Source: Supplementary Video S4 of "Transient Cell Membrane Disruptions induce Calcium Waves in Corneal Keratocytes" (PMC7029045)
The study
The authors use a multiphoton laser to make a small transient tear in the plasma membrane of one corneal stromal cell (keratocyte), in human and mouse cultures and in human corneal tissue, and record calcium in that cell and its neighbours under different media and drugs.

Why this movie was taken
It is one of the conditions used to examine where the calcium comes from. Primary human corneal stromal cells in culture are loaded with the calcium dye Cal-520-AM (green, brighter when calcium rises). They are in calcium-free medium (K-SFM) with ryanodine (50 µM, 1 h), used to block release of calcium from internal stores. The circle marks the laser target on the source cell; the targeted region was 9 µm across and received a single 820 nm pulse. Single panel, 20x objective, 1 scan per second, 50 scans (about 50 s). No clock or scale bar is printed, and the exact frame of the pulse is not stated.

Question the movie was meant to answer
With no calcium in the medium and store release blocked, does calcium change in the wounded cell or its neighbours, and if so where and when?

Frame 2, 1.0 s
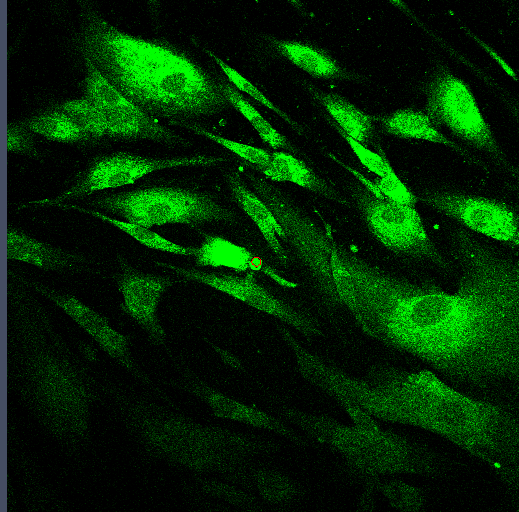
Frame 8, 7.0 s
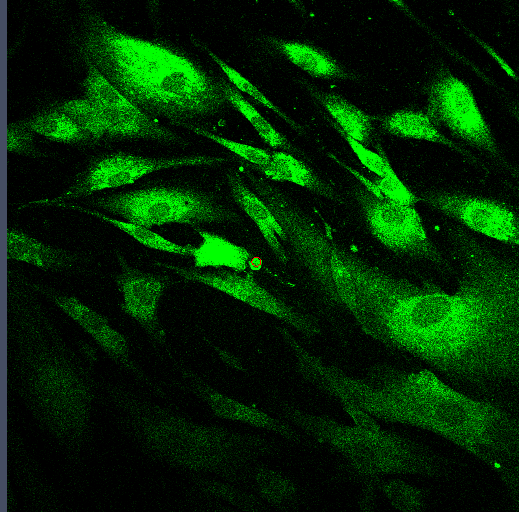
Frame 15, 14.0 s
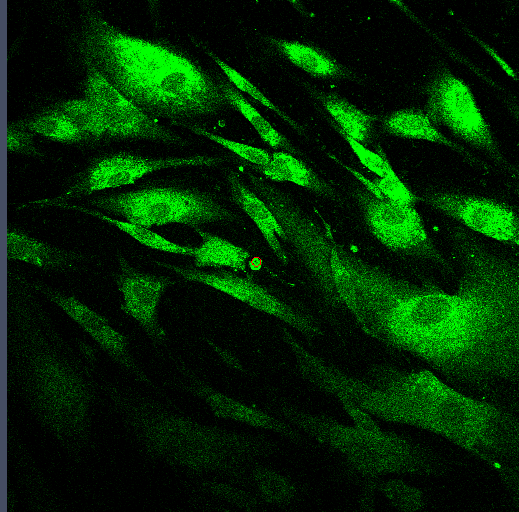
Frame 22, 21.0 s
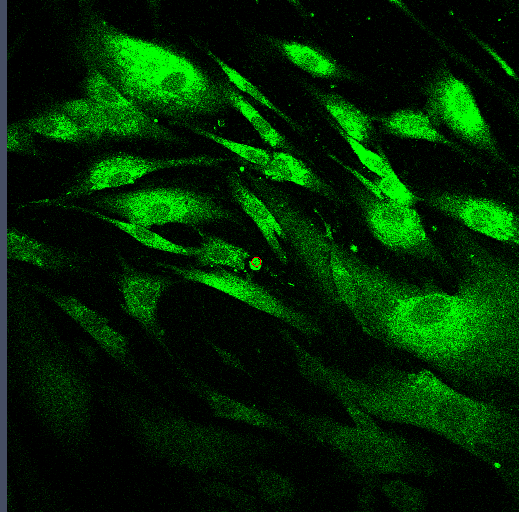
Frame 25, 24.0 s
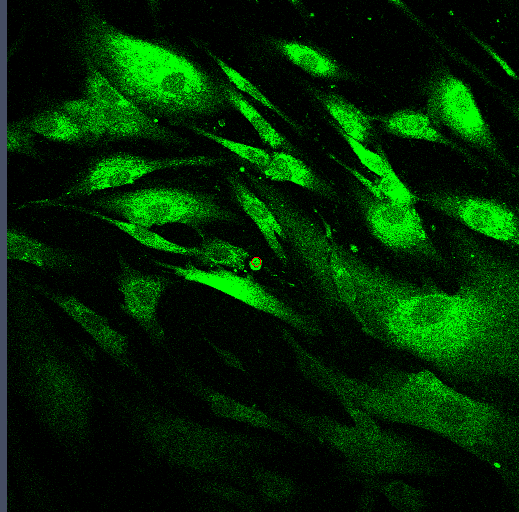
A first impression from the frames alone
The neighbour responds in two steps at two different places. Seen: the stretch closest to the wound rises about 15-25% within seconds of the pulse and holds. The large rise begins about 17 s later roughly 30 µm from the target, and the stretch nearest the wound joins only at 22-24 s. Inference: two signals may act, a fast local one at the wound (spilled contents, residual entry or a local messenger) and a slower one delivered along the flank of the source cell. A diffusing messenger from the tear would be expected to trigger the nearest stretch first unless sensitivity varies along the neighbour.

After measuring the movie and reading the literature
Neighbour cell brightens weakly before its calcium burst
In one neighbour of one laser-torn cell, the calcium dye brightened weakly beside the wound within seconds, the weak rise extended along the cell for over ten seconds, and the cell's large calcium burst then started in a stretch that had already brightened, centred about 30 micrometres from the wound.

This rests on 1 neighbour of 1 wound, with one frame before the pulse; 0 of 5 other movies repeat the full pattern, 2 of them being too crowded to test. The tests that would decide cause (blockers in calcium-free medium, repeat wounds, a non-calcium dye) cannot be run here.

A tear in one corneal stromal cell made one elongated neighbour respond without external calcium and with ryanodine. The first reader said it answers in two steps at two places. The pixels support two phases, but not two clearly separate places.

The early phase is real. In the first four frames after the pulse the neighbour's core opposite the wound is 16-20% above frame 1, 3.4-4.4 sd beyond control boxes. Source glare dominates the upper edge and may add to the first frames, since the early core signal falls with distance from the source. Later the core holds 19-33 grey levels while the source fades, against about 1-8 on the other side of the source.

The weak rise then extends along the cell over about ten seconds. By frames 15-18 the stretch where the first burst pixels appear is at 1.31-1.39 times baseline, against 1.16-1.18 at s=75-85 beside the bridge. Those pixels appear at frame 21, centred about 32 px from the target; the wave travels both ways. Thus the "slow" site had been rising for over ten seconds.

Three measurements go against a neat story. Take-off by 15% crossing is broad and includes s=65, only 8 px from the bridge. With bright pixels dropped, s=65 stands higher than the ignition stretch. The far right end rises early while the stretch before it does not.

The simplest reading is one weak input near the bridge that spreads and ignites store release where the cell is more excitable. That is inference. A second input along the source's flank, which nearly touches the neighbour at s=45, remains open, as do slight direct damage to a neighbour protrusion and transfer of dye.

In the calcium-free movie without drug, one neighbour of two shows a pre-rise, in the same place as its burst. With thapsigargin or BAPTA, one movie each, I saw no neighbour response.

Fig 2 and the text give whole-cell counts above a 50% threshold and do not describe this. Two-component waves between astrocytes are known and nucleation of a cell-wide wave from small local rises has been modelled. What is left is a single-cell case with an interesting start site.

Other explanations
1. Two inputs, as the first reader proposed: fast at the wound, slow along the source's flank. About 20%. For: the source body comes within 2 px of the neighbour at s=45, and the late ramp there outgrows that at s=75-85. Against: the ramp follows the early rise continuously, and s=65 takes off as early as s=45. No drug test separates them.
2. Direct minor damage to a neighbour protrusion beside the target, then internal spread. About 15%. For: the bridge brightens in the first frame after the pulse and later with the neighbour; the neighbour comes within 12 px of the target. Against: I saw no loss of dye in the neighbour.
3. Extracellular ATP or another messenger, with uneven sensitivity. About 10%. For: apyrase reduces human responses with calcium present; the out-of-sequence rise at the far end would fit. Against: control boxes elsewhere do not rise; single nearby cells were not traced.
4. Glow, overlap, spilled dye, or dye crossing a junction. About 10%. For: top-edge pixels rise 20-90 levels and fade with the source, and the first-frames rise in the core falls with distance from the source as glow would, from 21 to 3.5 levels over 14-34 px. Against glow in the core: in f7-10 the core gains 16-27 levels against about 0-7 above the source at the same distances, and in f15-18 it still holds 19-33 although the source has dropped from 249 to about 137-163. S3 dark ground at 8-22 px rises 1-4. Dye transfer is not excluded.

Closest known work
Nearest, PMC5640625 (opened, passages): astrocytes; fast persistent rises near the stimulus via gap junctions, slow transient ones far off via ATP. Same: two components. Differs: between cells, not inside one neighbour; calcium-free medium abolished the persistent part.
PMC3706728 (opened, passages): astrocyte model in which small local rises nucleate a delayed cell-wide wave. Same logic as the best explanation; a model, without a wound.
PMC7771078 (opened, passages): laser-ablated heart cells; calcium moves sequentially through cell contacts. Differs: no sub-threshold phase with displaced ignition in the passages read.
PMC4496347 (opened, passages): single-cell photodynamic injury; fast NO and slower gap-junction calcium wave in bystanders. Differs: two messengers, many cells.
PMC11023258 (opened, passages): same group, corneal epithelium; counts and areas.
PMC7253181 (not opened, abstract listing): IP3-evoked signals with two release modes.
Left as new: only the subcellular order (weak rise beside the wound, burst centred about 30 µm off) in 1 neighbour of a wounded corneal stromal cell.

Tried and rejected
Drift, repeated frames and whole-field brightness change: rejected. Glow as the whole cause: contaminates the edge and may add to the first frames, but does not explain the later core signal. Clipping (11-15% saturated pixels at s=65-75 by f10-20 and over 70% at peak in the middle stretches): dropping bright pixels keeps the climb at s=35-55 and the sag at s=75-85, but raises s=65 to 1.45-1.71, so it no longer lies below s=45. A passive spread from the bridge alone: looks insufficient, not formally excluded. Full pattern in five other movies: not found. Not done: diffusion fit, traces of single nearby cells in S4, whole-cell traces in S3, S5, S9. The tool budget is spent.

